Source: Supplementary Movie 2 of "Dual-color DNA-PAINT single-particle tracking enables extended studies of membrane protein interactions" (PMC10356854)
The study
The authors label proteins with DNA docking strands that short dye-carrying DNA strands bind and leave repeatedly (DNA-PAINT), and test this for following single proteins and their pairing on artificial membranes and living cells.

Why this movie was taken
It shows the tracking analysis of Supplementary Movie 1, a TIRF recording of purified FKBP(F36V)-SNAP protein anchored to a supported lipid bilayer. There are no cells. The protein carries one of two docking strands, read by Cy3B (magenta in the paper) or ATTO643 (green) strands. The text cites the movie for protein given the dimerizing ligand AP20187; the caption does not name ligand or dose. This is a single-panel plot of computed trajectories, not camera images: magenta and green lines are tracks from the two channels; yellow shading marks tracks the software scores as co-diffusing (under 300 nm apart, for over 10 camera frames). Source recording 25 frames per second; printed clock 0.00 to 39.92 s. Scale bar 10 µm.

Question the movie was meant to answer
Do tracks from the two channels move together, and if so where, when and for how long?

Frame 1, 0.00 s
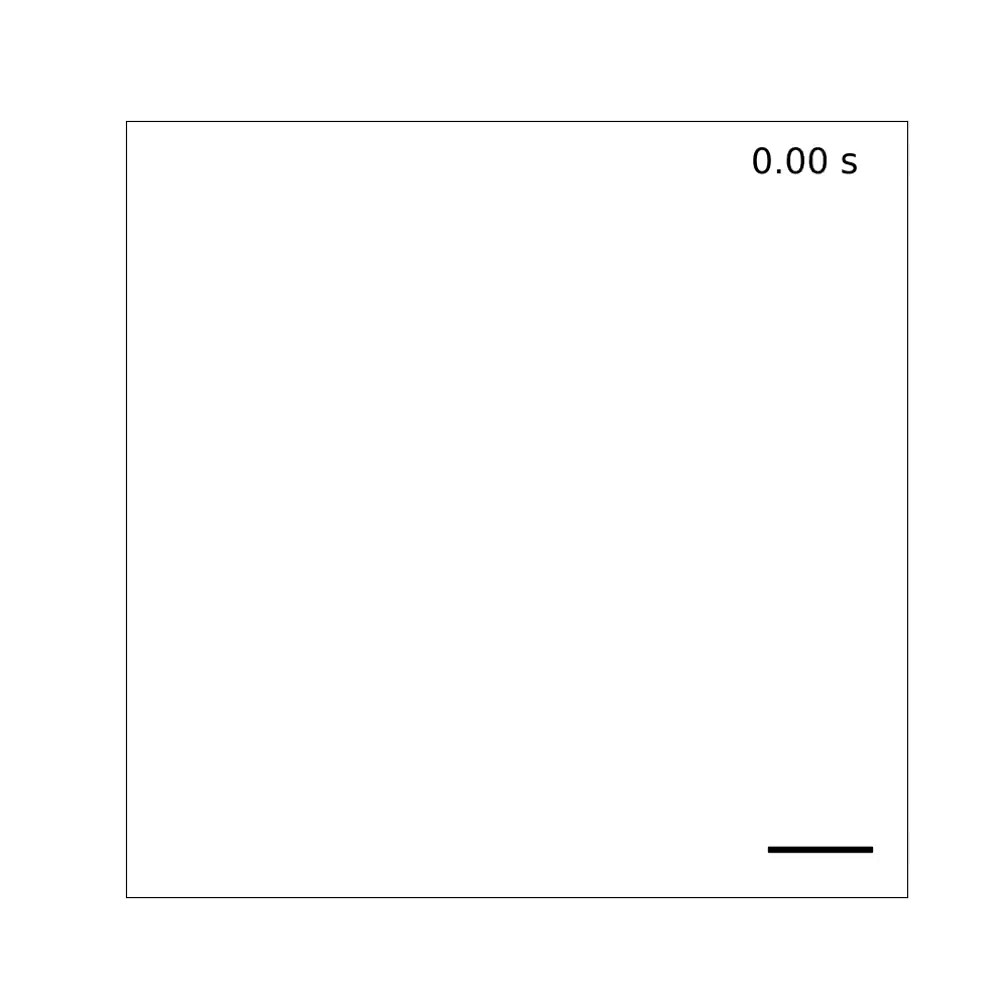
The system is a purified protein, FKBP(F36V)-SNAP, anchored to a fluid lipid bilayer on glass, where each molecule should wander in two dimensions by Brownian motion. FKBP(F36V) has an engineered binding pocket and, as known from other work, does not pair appreciably on its own. AP20187 carries two copies of the pocket's ligand, so one drug molecule can bridge two proteins into a dimer. The SNAP tag holds one of two DNA docking strands, read by Cy3B or ATTO643 strands. Because these strands bind and leave repeatedly, fresh dye replaces bleached dye, and a protein can be followed for longer than a single fixed dye would allow.

The experiment asks whether Cy3B and ATTO643 tracks travel together. Staying within 300 nm for more than 10 camera frames, about 0.4 s, is hard for independent diffusers to do by chance, so it suggests a physical link. Dimers carrying the same docking strand twice would escape this test, as would those with an unoccupied strand.

At 0.00 s no track is drawn in a field roughly 75 µm wide. This does not show an empty bilayer: a path needs positions from successive frames, so proteins are probably already present and diffusing. Their density, mobility and pairing cannot yet be judged.

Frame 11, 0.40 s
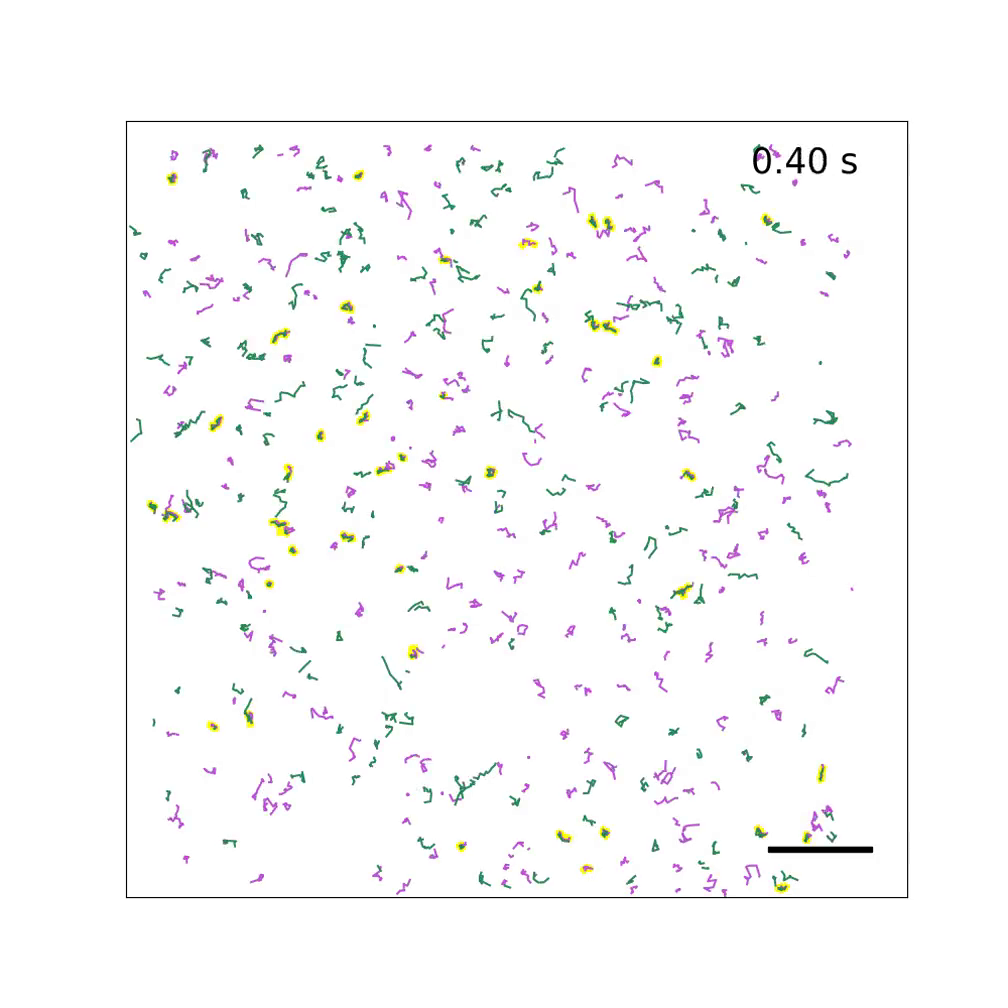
Several hundred proteins are already diffusing across the bilayer. By 0.08 s both Cy3B and ATTO643 tracks are spread through the field, so the blank start was indeed only a tracking limit. By 0.40 s these stubs have become crooked paths with no shared direction, as expected for Brownian motion in a fluid membrane. Many unpaired tracks span about 1 µm and some 2 µm, which fits diffusion of roughly 0.5–0.7 µm²/s.

A few dozen scattered tracks are scored as co-diffusing, most of them marked by 0.08 s. The 10-frame test could not yet have been met, so the software is marking them retrospectively; these proteins were probably paired before recording began, and their binding was not seen.

Marked tracks are mostly more compact than unmarked ones. AP20187-bridged dimers, with two membrane anchors, would probably feel more drag. Molecules stuck at bilayer defects could look similar, and slow movers also pass the 300 nm test more easily.

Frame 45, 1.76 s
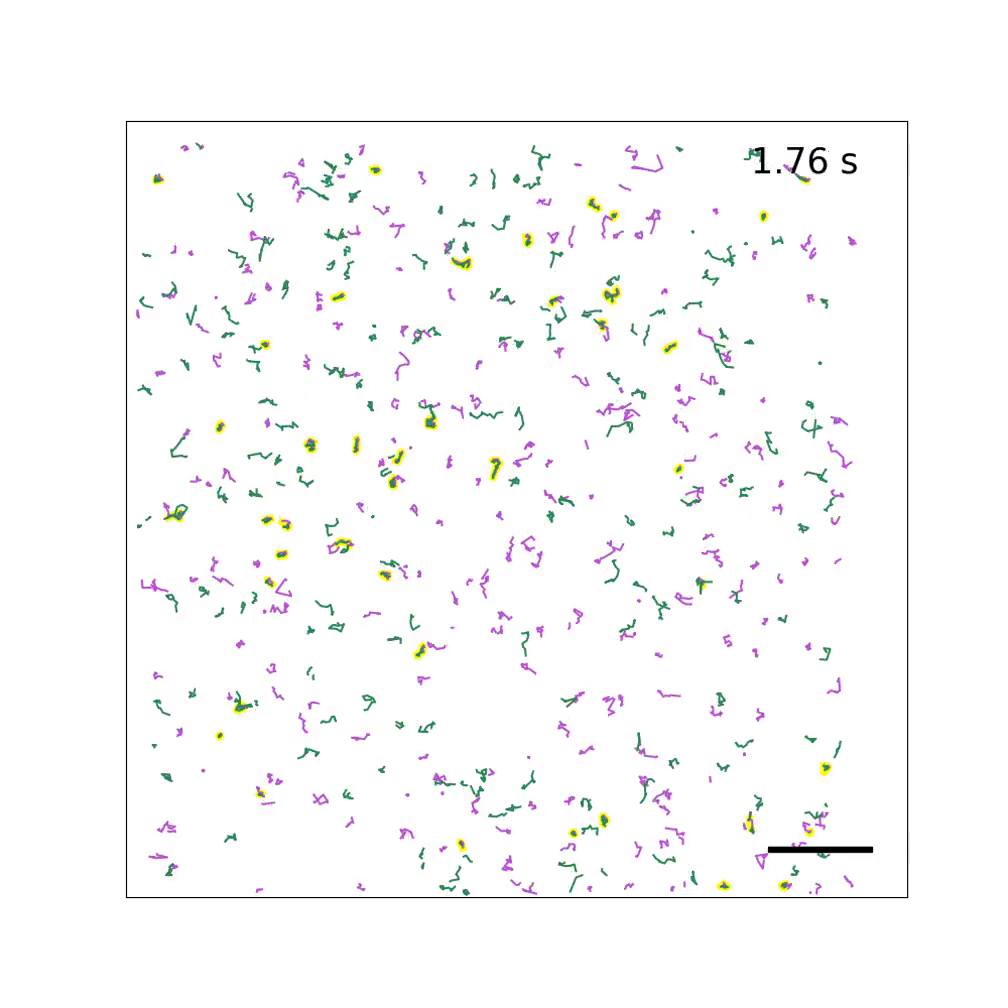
Most of the paired proteins have stayed together for the whole 1.36 s, more than three times the 0.4 s threshold. Roughly 36 of about 39 marked Cy3B–ATTO643 pairs can be followed from 0.40 s, and most have drifted about 0.5–1.5 µm. Shared movement over such distances argues for a physical link and against both being stuck at a bilayer defect, although a few barely moved and could still be trapped. Their displacement suggests roughly 0.3 µm²/s, about half the mobility of the unpaired proteins. In other work on supported bilayers, the diffusion of dynamin fell in inverse proportion to its number of subunits [PMC8490153], so a halving is about what a dimer should show.

The pool of marked pairs holds near 40 and remains scattered, consistent with a population near steady state. Individual marks appear and disappear, but a dye strand binding or leaving its docking strand could cause this without the proteins pairing or separating.

Paths have not lengthened since 0.40 s, so the plot shows only recent history; path length is not a measure of pairing time.

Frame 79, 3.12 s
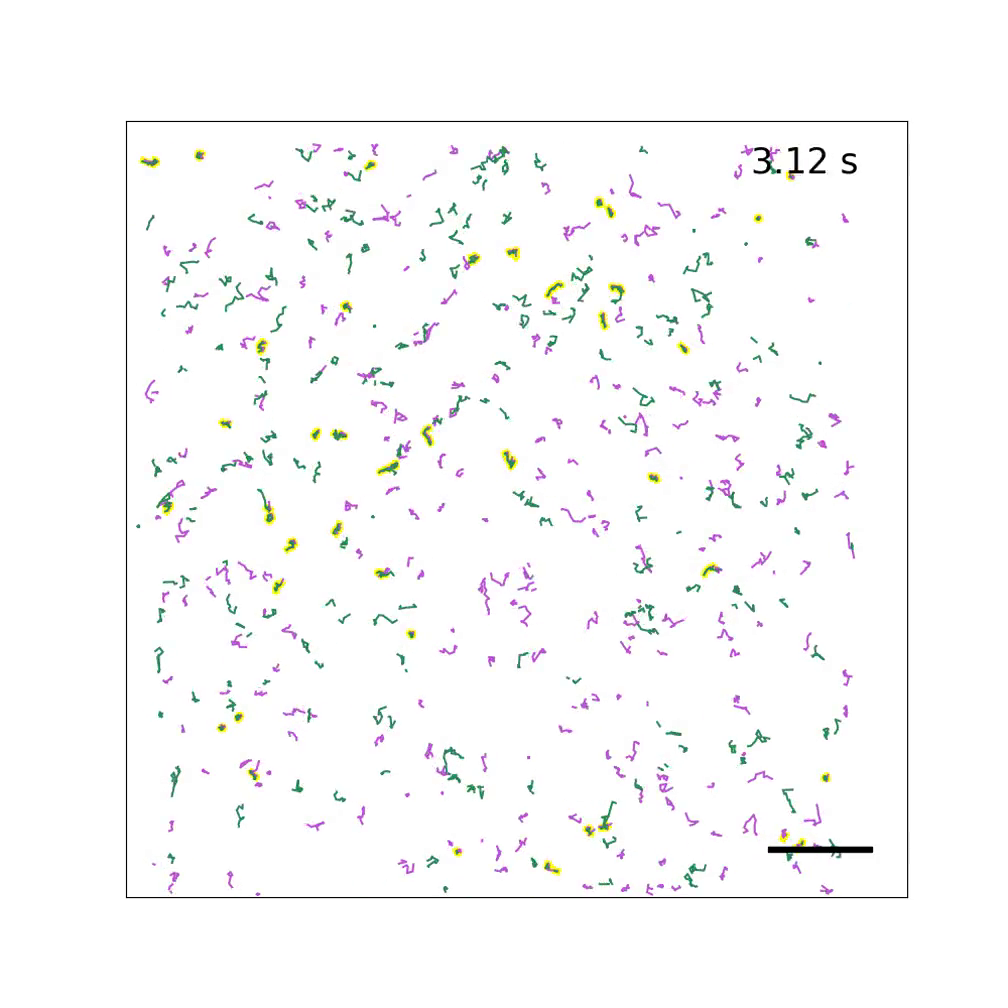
Most of the marked protein pairs stay together and keep diffusing, so the linkage commonly outlasts this 1.36 s interval. About 35 of 40 can be followed through it, most moving roughly 0.5–2 µm, which again gives about 0.3–0.4 µm²/s. Neighbouring pairs move in different directions, and two pairs that start about 2 µm apart remain distinct as they come closer. This argues against bulk membrane flow or stage drift carrying unlinked proteins along together; each Cy3B–ATTO643 pair behaves as its own diffusing unit, as a ligand-bridged dimer would.

The marked population remains near 40, with losses roughly matched by gains. One of two close neighbours near the centre loses its mark by about 2.2 s, while a new mark appears near the field's edge by 2.0 s. Dimer separation or formation is possible, but dye-strand exchange, interrupted tracking or entry from outside the field would look much the same. These marks therefore set a minimum pairing time and do not directly measure the ligand's unbinding rate.

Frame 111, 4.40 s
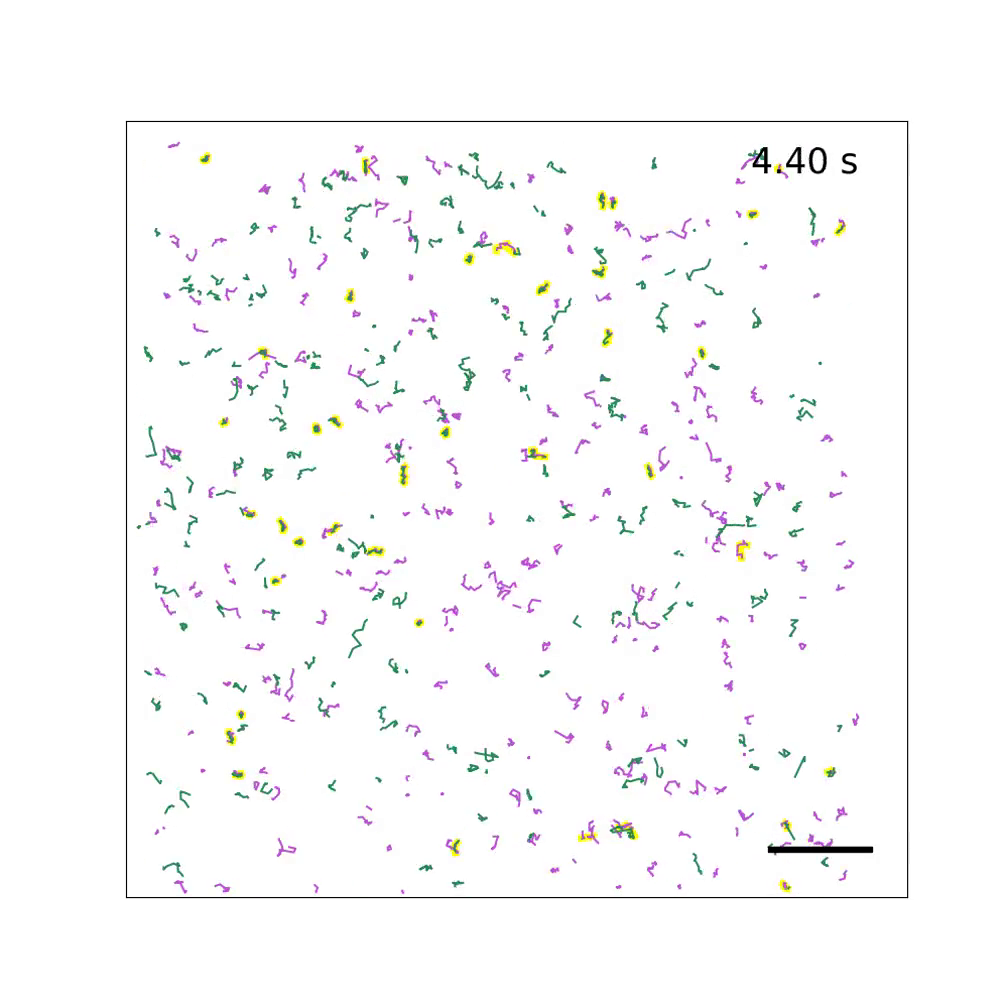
Most of the paired proteins remain linked while diffusing: just over thirty of nearly forty marked Cy3B–ATTO643 pairs can be followed across this 1.28 s. That survival implies a mark lifetime of several seconds, still a minimum because dye exchange and tracking gaps also end marks. One pair near the field's edge loses its mark by 3.52 s, another by 4.16 s, and others appear, so the population stays roughly steady.

Pair mobility varies. Many pairs move 1–2 µm, but one, right of centre, travels about 3.5 µm in steady steps, far more than the average pair, perhaps with less bilayer drag. In contrast, a pair at the upper right, mobile until now, stops moving at about 4.1 s while keeping its mark, probably caught at a bilayer defect.

Two pairs near the top stay about 1 µm apart without merging. At 3.76 s, two marks left of centre overlap, then lie clearly apart by 4.00 s. With one pocket per FKBP and a two-headed ligand, binding should stop at dimers, so these are probably chance encounters.

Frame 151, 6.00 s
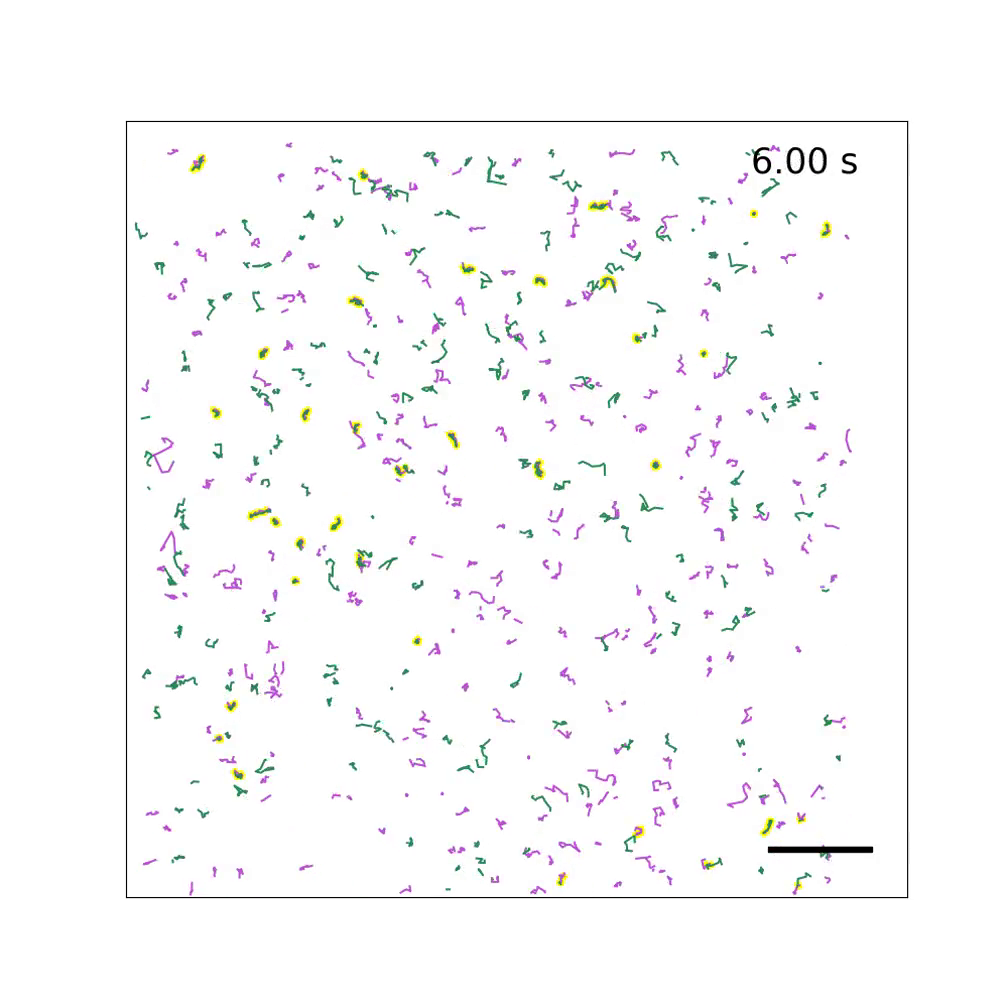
The protein pairs keep diffusing as independent units, and most outlast this 1.6 s: about 33 of just under forty marked Cy3B–ATTO643 pairs can be followed plausibly, consistent with a mark lifetime of several seconds. Losses exceed gains, though, and the count slips to about 34. Left of centre, two neighbouring pairs separate from about 2 to 5 µm, each keeping both colours; lower down, two others approach from over 3 to under 2 µm yet stay distinct. Bulk flow could not do both.

Mobility is clearly mixed. A pair right of the upper centre travels about 3 µm, supporting a faster subset, while the pair that stopped at the upper right stays within 0.1 µm for almost the whole interval. While it is held, co-location is weaker evidence of dimerization, but its two proteins had moved together before they stopped.

The fast pair noted earlier loses its mark by about 5 s. Separation is possible, but large steps also make tracks harder to link, so fast pairs may be undercounted. The two close pairs near the top now share one elongated mark; they probably overlap, or one lost a dye, rather than fusing.

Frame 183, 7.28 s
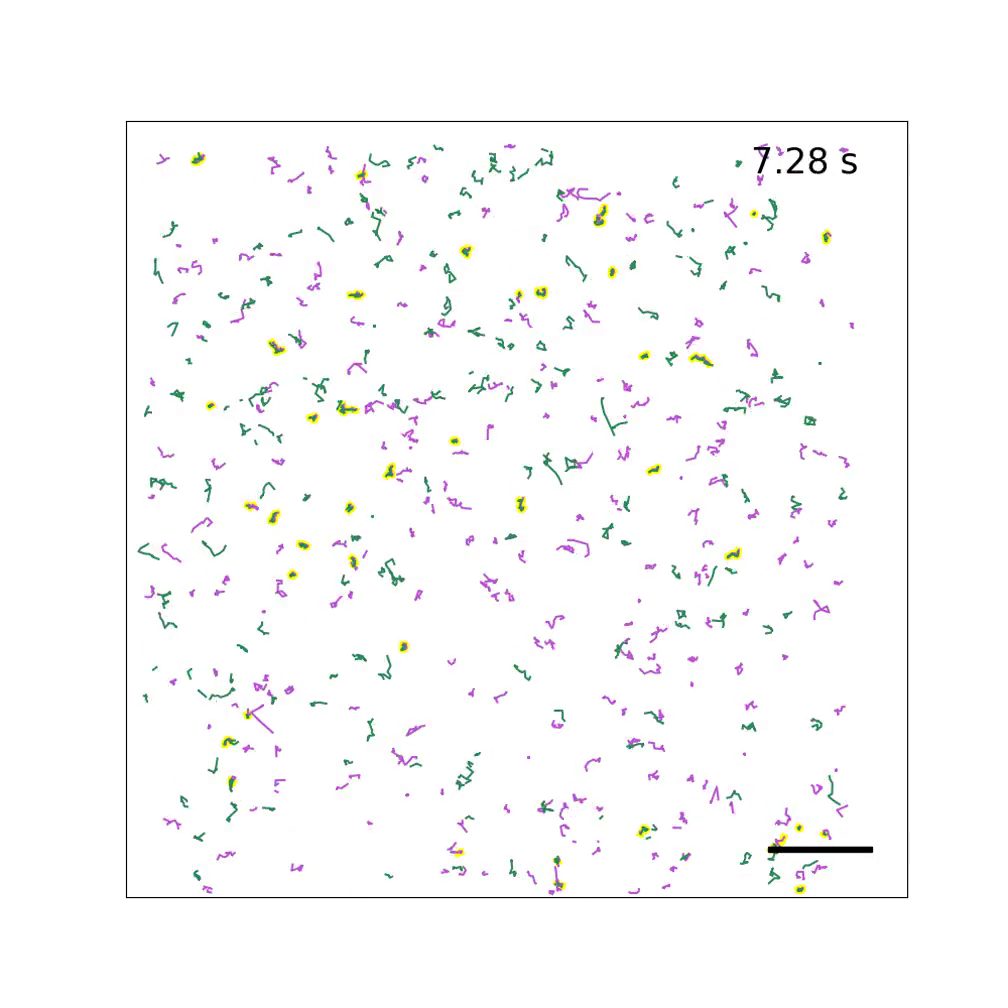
Most of the dimer-like units stay linked and diffusing: more than thirty of about 35 marked Cy3B–ATTO643 pairs can be followed plausibly through this 1.28 s. That is better retention than before, and suggests marks may often last nearer ten seconds than a few, though nearby replacements could inflate the match. New marks bring the count back toward 40.

One pair just above the centre travels about 3.6 µm toward it without losing its mark, so its two proteins share many large steps. This strengthens the case for a fast subset that is physically linked. In contrast, the pair at the upper right remains a fixed dot, still held where it stopped and probably pinned to a bilayer defect.

Right of centre, a new mark appears by 6.64 s and persists. Dimer formation or dye strands binding an existing dimer could explain it. Another, marked by 6.24 s, stays about 2 µm from its neighbour without merging.

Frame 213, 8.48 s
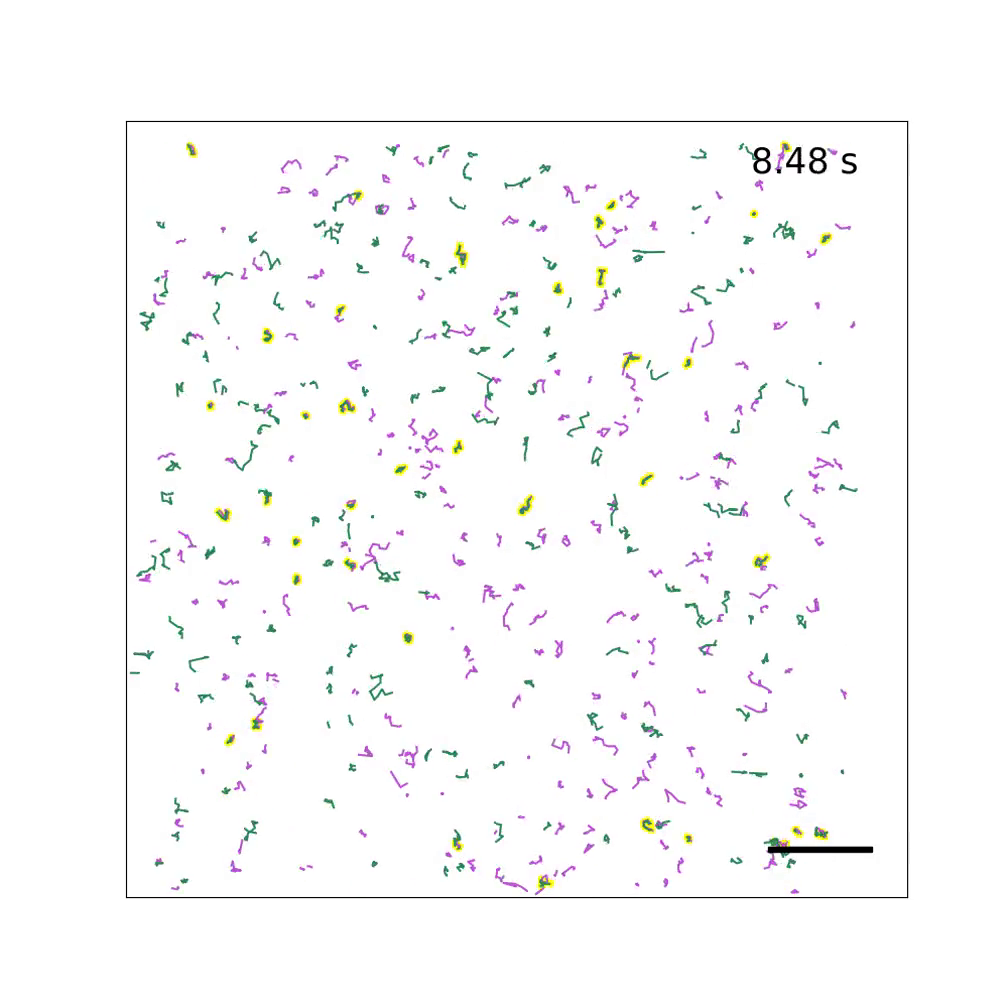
The protein pairs hold together again: about 35 of nearly 40 marked Cy3B–ATTO643 pairs can be followed across this 1.2 s, supporting mark lifetimes near ten seconds, with the same caution about mistaken matches. Left of centre, two neighbouring pairs move from about 2.5 to 4.5 µm apart, each keeping its mark, as independently diffusing dimers should.

Near the top, the elongated mark resolves into two by 7.84 s, and both persist about 2 µm apart. Two dimers had probably lain close together, although a second pair could have regained its dyes.

Not every mark is long-lived. One at the lower left appears by 7.68 s and is gone by 8.32 s, barely beyond the 0.4 s threshold, so a chance encounter is as plausible as brief binding. Besides the fixed pair at the upper right, another at the left hardly moves and may also be held.

